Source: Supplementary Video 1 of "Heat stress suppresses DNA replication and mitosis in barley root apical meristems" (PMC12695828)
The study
The authors grow germinating barley (Hordeum vulgare, cultivar Golden Promise) at constant temperatures from 15 to 37°C and examine root growth, cell division and nuclei in the roots.

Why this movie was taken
It is the time-lapse record behind the root growth measurements. Wild-type seeds were kept at 4°C for 48 h, then at 21°C for 12 h so that all had started germinating, and mounted in vertical square Petri dishes with wet filter paper and moist soil substrate. They were photographed in the dark in infrared mode, so the picture is greyscale with no fluorescent marker. Nine panels stand side by side, each a seedling at the temperature (°C) printed above it: 15, 18, 21, 24, 27, 30, 33, 35, 37. Images were taken every hour; the printed clock runs from 0 h to 60 h. The methods mention an initial 5 h temperature acclimatization; whether the clock starts after it is not stated. The white bar is unlabelled (1 cm in the related figure).

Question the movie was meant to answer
How do the roots grow over time at each temperature, and how do the temperatures compare?

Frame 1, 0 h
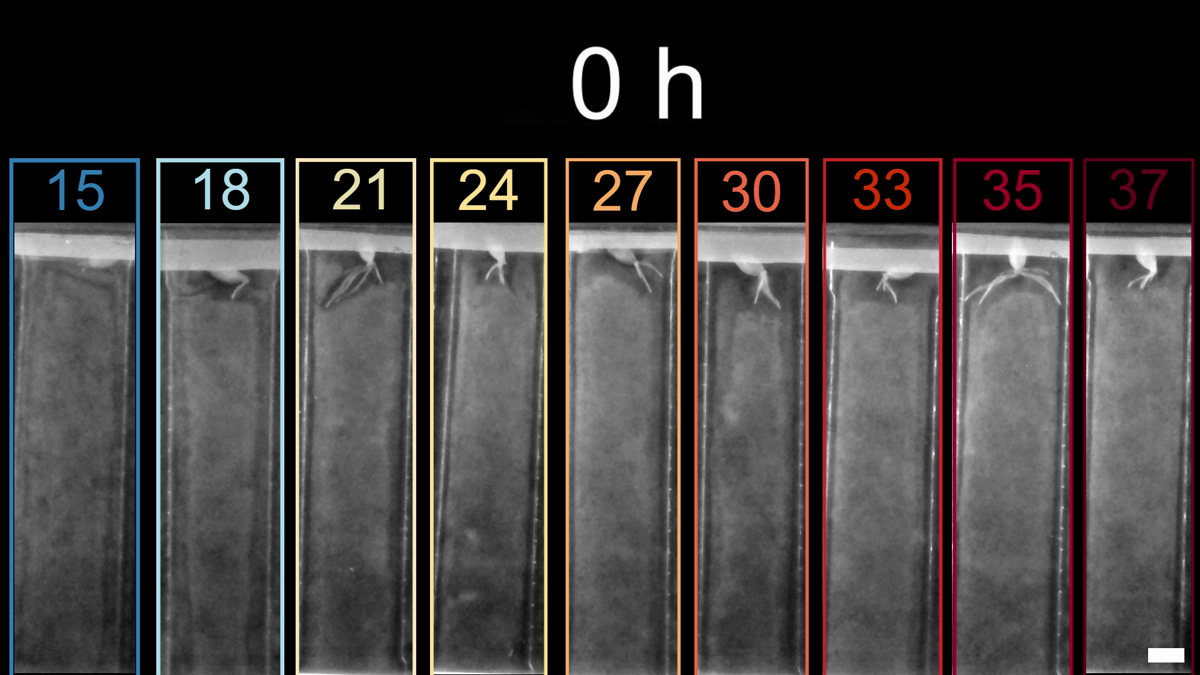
Each barley grain is feeding its first organs from the starchy endosperm, because in the dark the seedling cannot photosynthesise. The embryo pushes out several seminal roots. At each tip, a meristem under the root cap supplies new cells by division, and just behind it those cells take up water and lengthen many-fold, driving the tip forward. Starch-filled columella cells in the cap sense gravity and steer growth downward. Temperature acts on all of this at once: enzyme rates, division cycle, wall loosening, water uptake and reserve mobilisation. Warming should therefore speed growth until heat damage or stress responses outweigh the gain. The movie can measure tip advance but cannot by itself separate division from elongation.

At the start, the seedlings are just past germination. Most grains carry two or more short, unbranched seminal roots, splayed obliquely from the embryo end. The 21 and 35°C seedlings have some of the longest roots, while the 15°C seedling shows no clear root below its grain. This head start does not follow temperature, so it probably reflects mainly grain-to-grain variation in germination timing, though some acclimatization growth may already be included. The fair comparison is therefore the length each seedling adds from here, with only one seedling per temperature.

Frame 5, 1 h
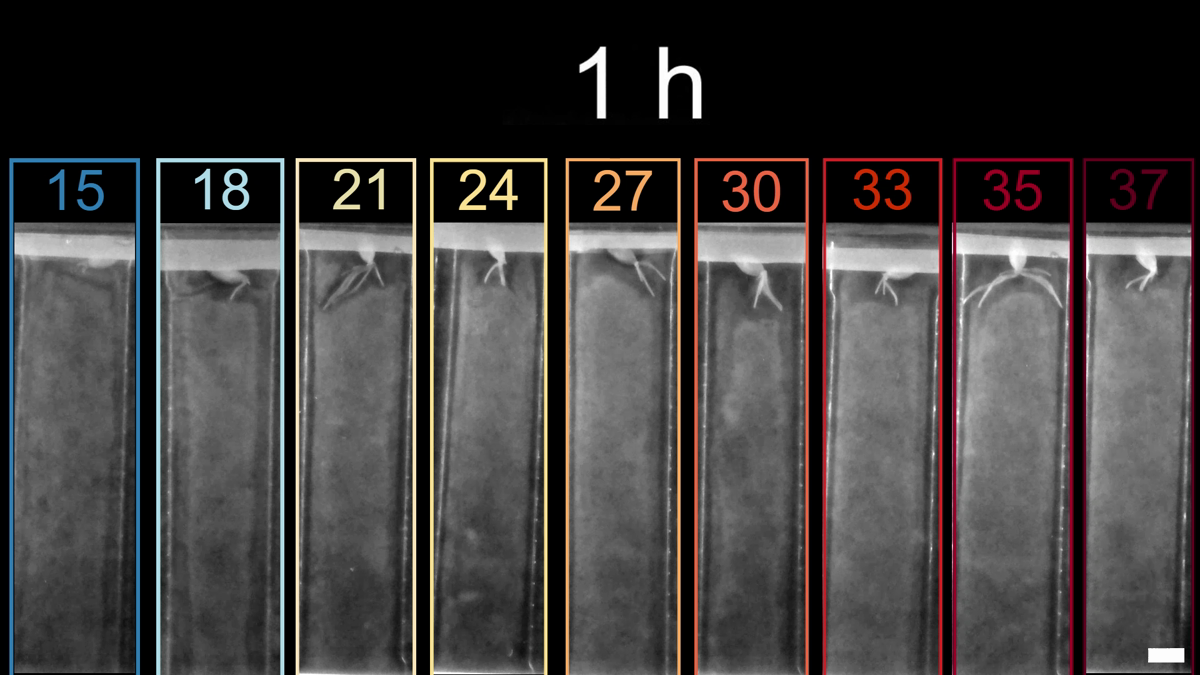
The roots have begun adding length over a wide range of temperatures. Taking the bar as 1 cm, tips at 21, 24, 27, 30, 33 and 35°C all advance by roughly a millimetre along their existing oblique paths. At 33 and 35°C the gain is not clearly smaller than at 30°C, so heat has not stopped growth at this early point. At 37°C the tips move by about half a millimetre at most, and at 15 and 18°C any advance is close to the limit of detection; one hour is too short to call that arrest or to rank the temperatures.

Growth this soon most likely comes from cells already behind the meristem. They take up water, and turgor stretches their loosened walls, pushing the tip ahead. In cereal roots a division cycle generally takes many hours, so cells born during this hour could add little length yet. If temperature changes the supply of new cells, that should show later as a sustained difference in rate. No root has visibly turned more steeply downward.

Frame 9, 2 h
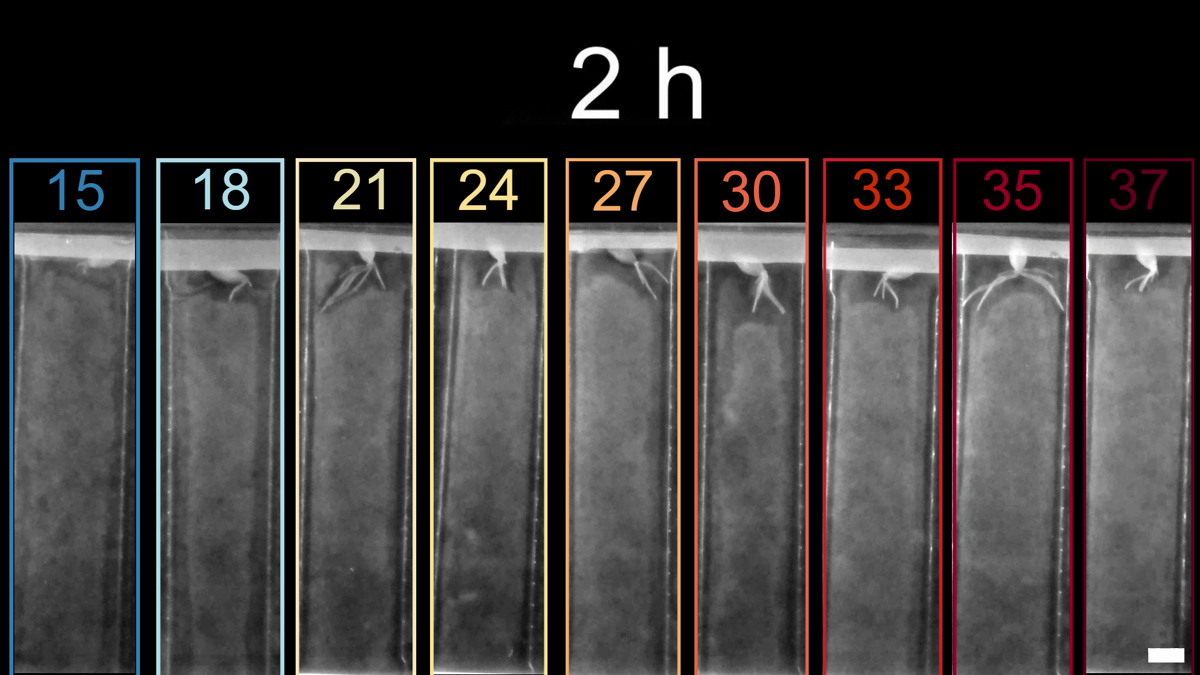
Seminal roots from 21 to 30°C keep elongating in this second hour, their tips moving roughly 1 mm, perhaps slightly more at 30°C, taking the bar as 1 cm. The 35°C roots also lengthen by about 1 mm and those at 33°C by only slightly less, so neither temperature has halted elongation. At 37°C the gain is a few tenths of a millimetre at most. At 18°C the first root still barely moves, but a second seminal root is now pushing out sideways from the embryo end, so cool conditions are allowing new roots to emerge. These gains are close to measurement error, so the warm temperatures cannot be ranked.

The extension still probably comes from turgor-driven expansion of cells formed earlier, which heat could sustain for a while even if it were already disturbing division. At 27°C the more sideways root is extending along a slightly downward arc, consistent with weak gravitropic bending, although its path already curved. This tip and the outer 35°C tips are now close to the chamber sides, so later deflection there could be mechanical rather than gravitropic.

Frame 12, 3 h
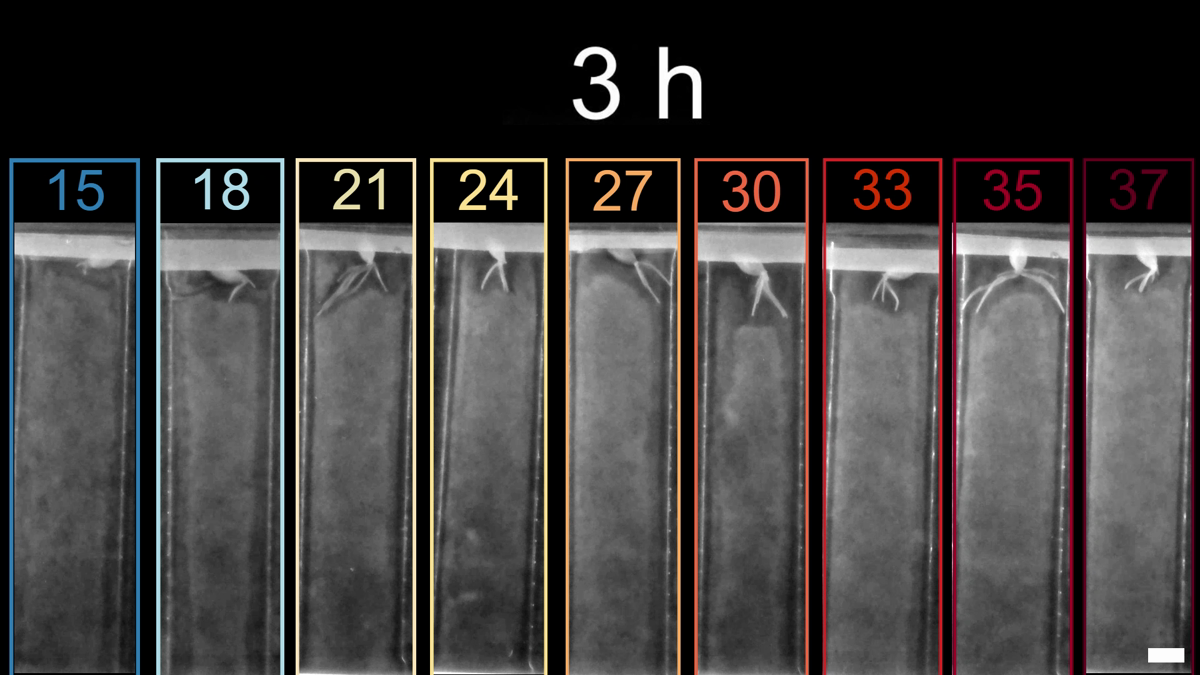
The seedlings from 21 to 30°C are maintaining elongation rather than changing pace. Their tips again advance by roughly 1 mm, up to 1.5 mm at 27°C, much as in the previous hours. Rates near 1 mm per hour are plausible for cereal seminal roots, and such steadiness suggests that the elongation zones still have enough turgor, wall loosening and sugar from the grain.

Roots at 33 and 35°C gain about half a millimetre or slightly more, and over the first three hours the two match each other at roughly 2-2.5 mm, only a little behind 30°C. At this stage 35°C is therefore no worse than 33°C. The cold seedlings are still starting up: short root tips can now be made out at the 15°C grain, and the second 18°C root has lengthened by about 2 mm since the start. At 37°C the total is under a millimetre, so growth is slow there from the beginning. Cold probably slows wall loosening and metabolism, whereas 37°C may impose heat stress, but slow growth alone cannot distinguish these causes. The outer 27°C root has now practically reached the chamber side, so its further path will be a poor guide to gravitropism.

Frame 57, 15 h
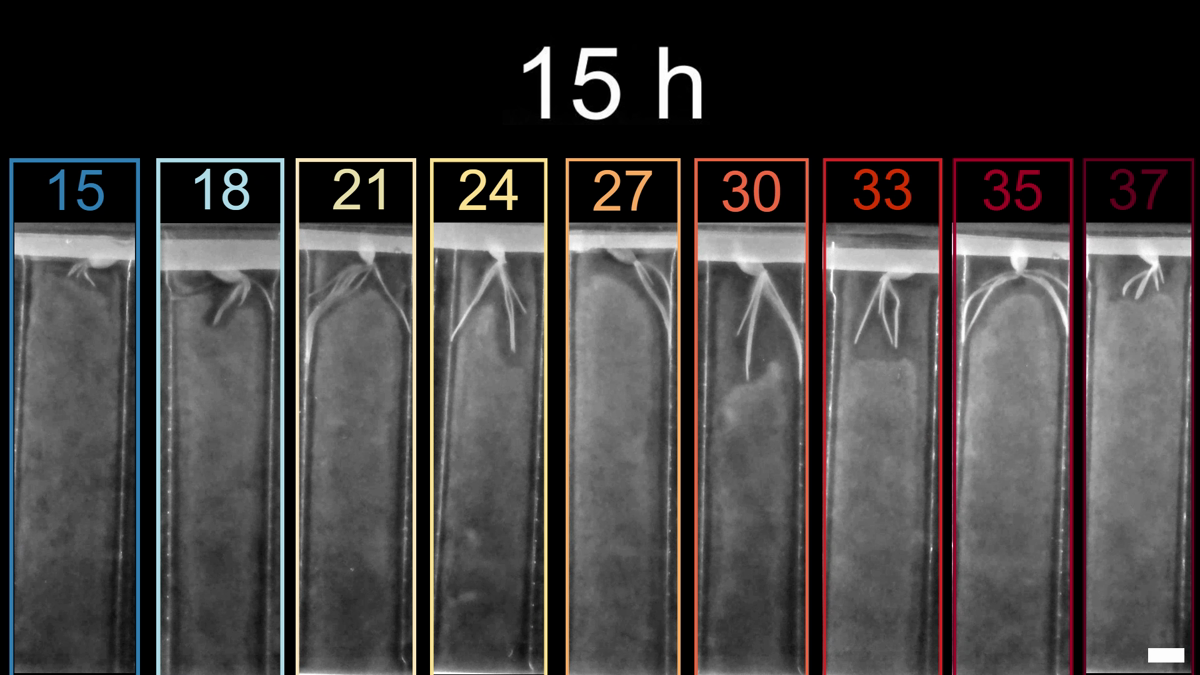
Warmth is now visibly separating the seedlings by added length. Taking the bar as 1 cm, the leading tips gain about 1.7-1.8 cm at 24 and 30°C, about 1.4 cm at 21 and 27°C, 1.0-1.3 cm at 33°C, 0.8-1 cm at 35°C and about 0.7-1 cm at 18°C. At 15°C the short roots lengthen by only about 4 mm, so cold slows growth without blocking it. At 37°C the first two roots add just 2-3 mm, roughly 0.2 mm per hour, yet two more short roots have emerged beside them: heat is holding back elongation more than emergence.

The rates are also moving in opposite directions. The 30°C roots speed up from just over 1 to about 1.7 mm per hour, whereas the 35°C roots slow from nearly 0.9 to about 0.5-0.7 mm per hour and lose their head start. Twelve hours approaches a typical cereal division cycle, so meristem-born cells probably increasingly sustain elongation; the fading at 35°C and weak growth at 37°C could reflect impaired division, expansion or both. Roots at 24, 30 and 33°C now include some pointing more steeply downward, consistent with gravitropism, whereas wall-hugging tips at 21, 27 and 35°C are mechanically guided.

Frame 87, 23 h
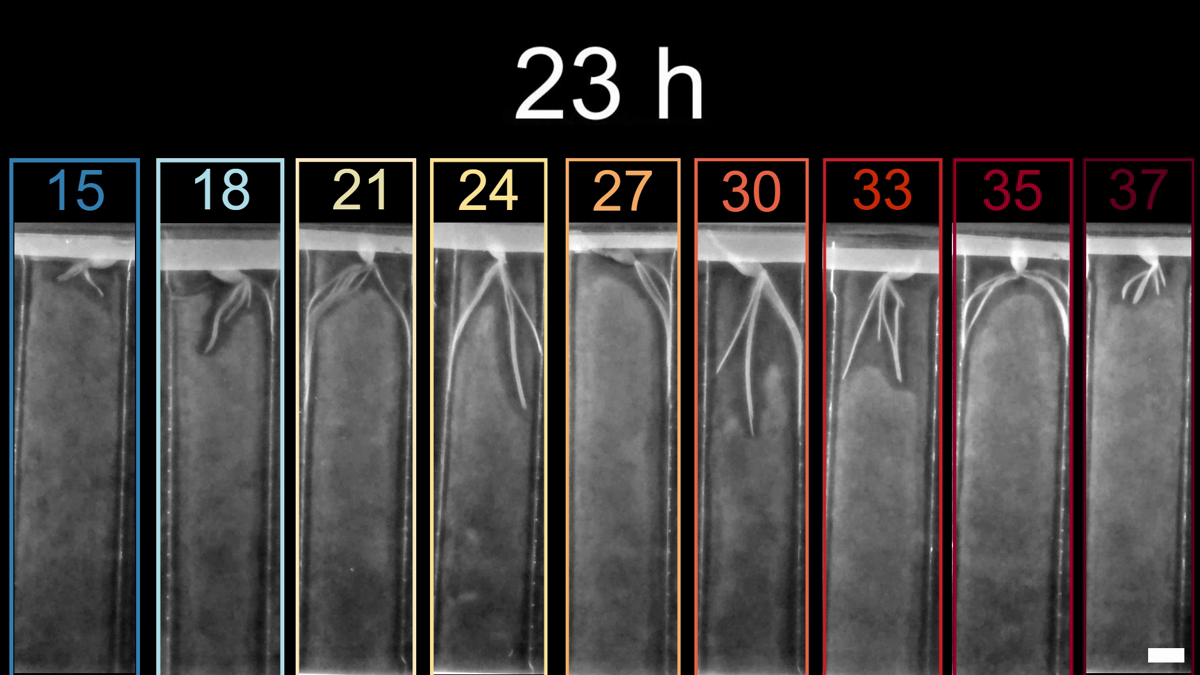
Seminal roots from 21 to 30°C now show sustained, faster elongation. Taking the bar as 1 cm, the leading tips at 24 and 30°C each add about 1.6 cm in 8 h, near 2 mm per hour and without an obvious pause, and those at 21 and 27°C about 1.35 cm. Such similar paces suggest a broad plateau, in which warmth beyond 24°C brings no extra speed. The 33°C tips gain about 1 cm, so growth there is active but slower. At 18°C the leading root adds somewhat under 1 cm, faster than before, perhaps because its growth zone has matured. The 15°C roots gain only millimetres.

By contrast, roots at 35 and 37°C add only about 2 mm, but they arrive there differently. The 35°C roots began at nearly 1 mm per hour and have faded progressively, which fits heat allowing existing cells to expand while disrupting later supply or expansion; the movie cannot say which. The 37°C roots simply continue at the slow pace they have had from the start. Shoots are appearing too: pale projections growing from the far end of the 30 and 33°C grains are probably coleoptiles.

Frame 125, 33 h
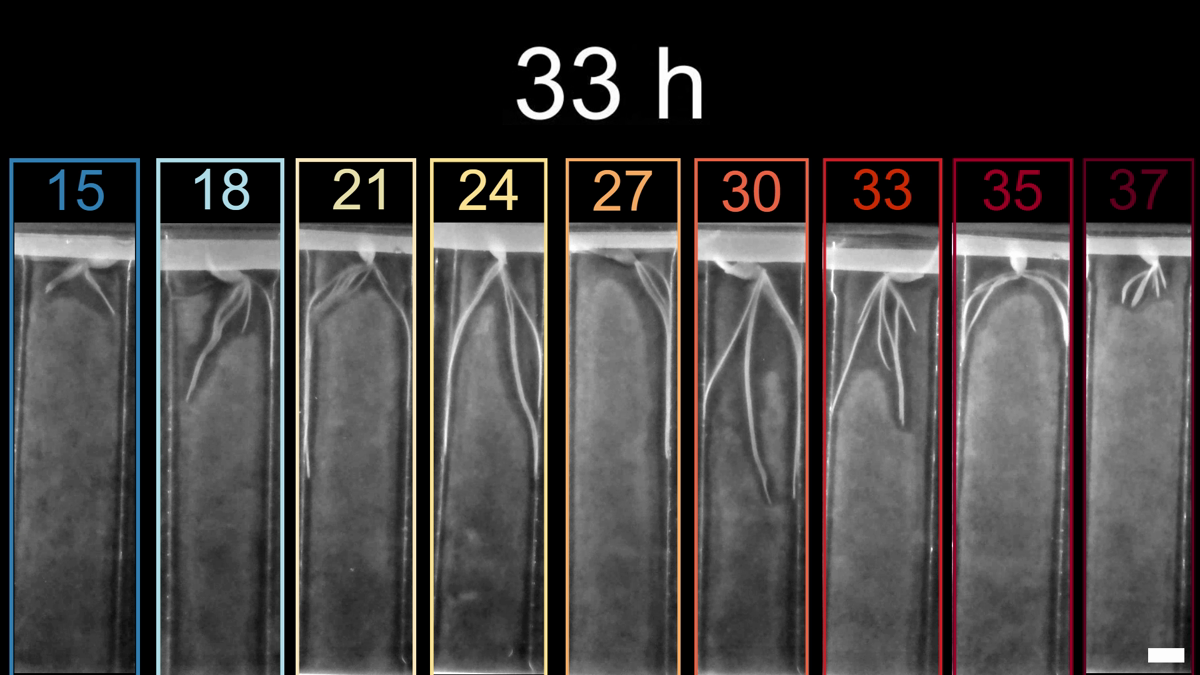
Seminal roots from 21 to 30°C keep up fast elongation, so division and expansion are evidently staying supplied. Taking the bar as 1 cm, the leading tips at 24 and 30°C add about 2.0 and 1.9 cm in 10 h. The wall-hugging roots at 21 and 27°C each gain about 1.7 cm, so both sit on or just below the same plateau. The 18°C root adds about 1.4 cm, faster than before and now similar to 33°C; 15°C also gains 6-7 mm. Cold therefore seems to delay and slow a working growth zone, which is still picking up speed.

The 33°C roots grow steadily at about 1.2 mm per hour. At 35°C one side shows no further gain and the other adds only about 3 mm before stalling, while at 37°C the tips add about a millimetre. Cold and heat have thus diverged: heat probably impairs the meristem, cell expansion or both, and recovery is not visible. The coleoptiles keep growing meanwhile. At 33°C the shoot has risen steadily from the far end of the grain, and at 18°C one has begun to do so; at 30°C the shoot now bends against the holder, where it probably pushes the grain askew.

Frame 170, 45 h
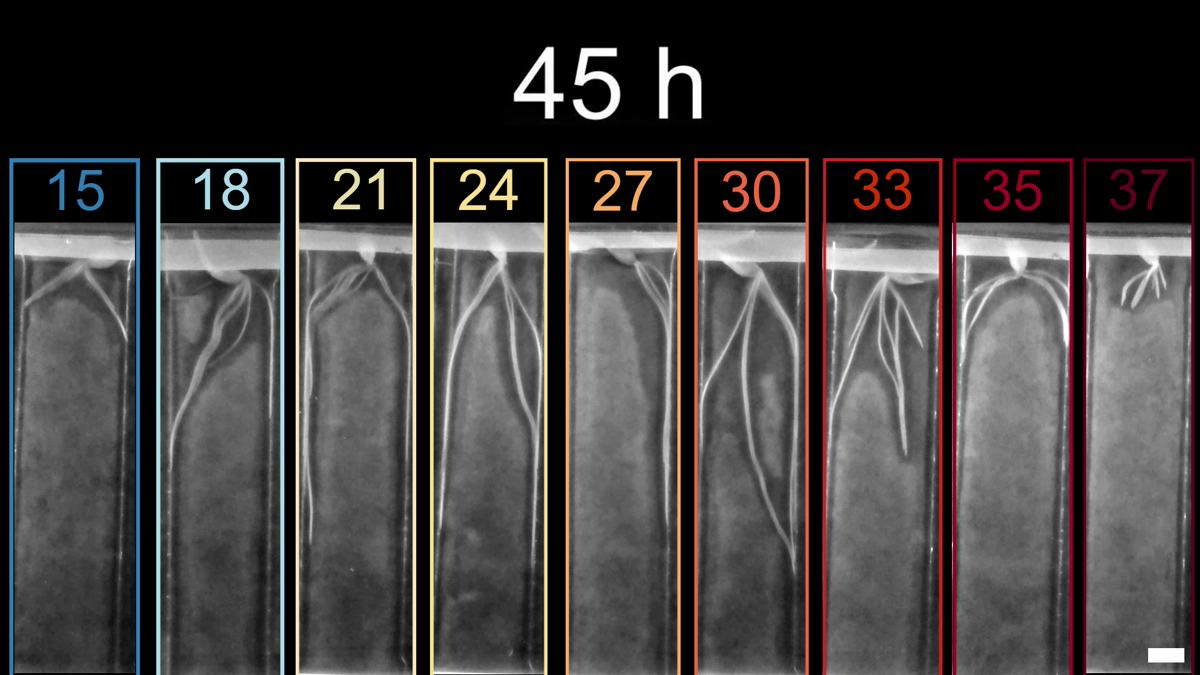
Heat at 33°C now seems to be slowing a root system that had grown steadily. Taking the bar as 1 cm, its central leading tip adds only about 0.8 cm in 12 h, roughly half its earlier pace, although it is clear of the chamber sides. This delayed decline is what a gradually failing supply of new meristem cells could produce, but reduced cell expansion or a peculiarity of this seedling would fit too. Roots at 35 and 37°C show no clear gain, so neither recovers.

The 18°C leading root adds nearly 2 cm, now outpacing 33°C and approaching the roughly 2 cm added at 21, 27 and 30°C; the 24°C roots also extend. The plateau therefore persists, with grain reserves apparently still sufficient. At 15°C the roots gain 7-8 mm, so the acceleration I described in the cold has mostly levelled off: cold sets a slower but stable pace. The central 30°C root now reaches the side, ending its unobstructed path.

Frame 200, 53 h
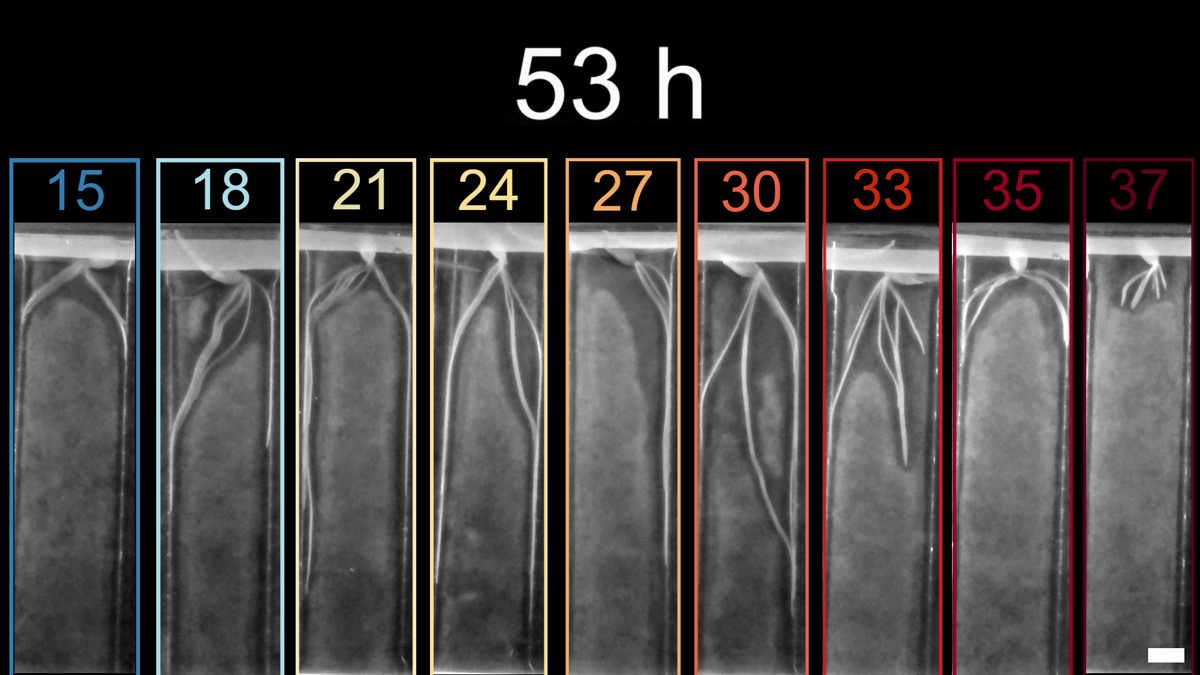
The barley root growing at 33°C is slowing further. Taking the bar as 1 cm, its central tip adds only about 0.3-0.4 cm in 8 h, roughly 0.4 mm per hour compared with about 0.7 before. That unobstructed root now advances more slowly than the leading 15°C root, which gains about 0.5 cm. Mild cold thus leaves a slow growth zone that keeps working, whereas heat at 33°C permits early growth that later fades. A shrinking supply of dividing cells would explain this gradual loss, although reduced cell expansion remains possible and this is only one seedling.

The plateau itself is beginning to tilt. Leading roots at 21 and 24°C still add about 1.4-1.5 cm, close to 1.8 mm per hour, so turgor-driven elongation and grain reserves continue to support fast growth. Those at 27 and 30°C add about 1.0-1.2 cm, and 30°C has dropped from about 1.8 to 1.5 mm per hour. The 18°C root, at nearly 1.2 cm, now matches these warmer seedlings, though guidance by the chamber sides makes small differences unreliable. Roots at 35 and 37°C still show no clear advance; no recovery is visible, but that does not tell us whether their meristems are dead or merely arrested.

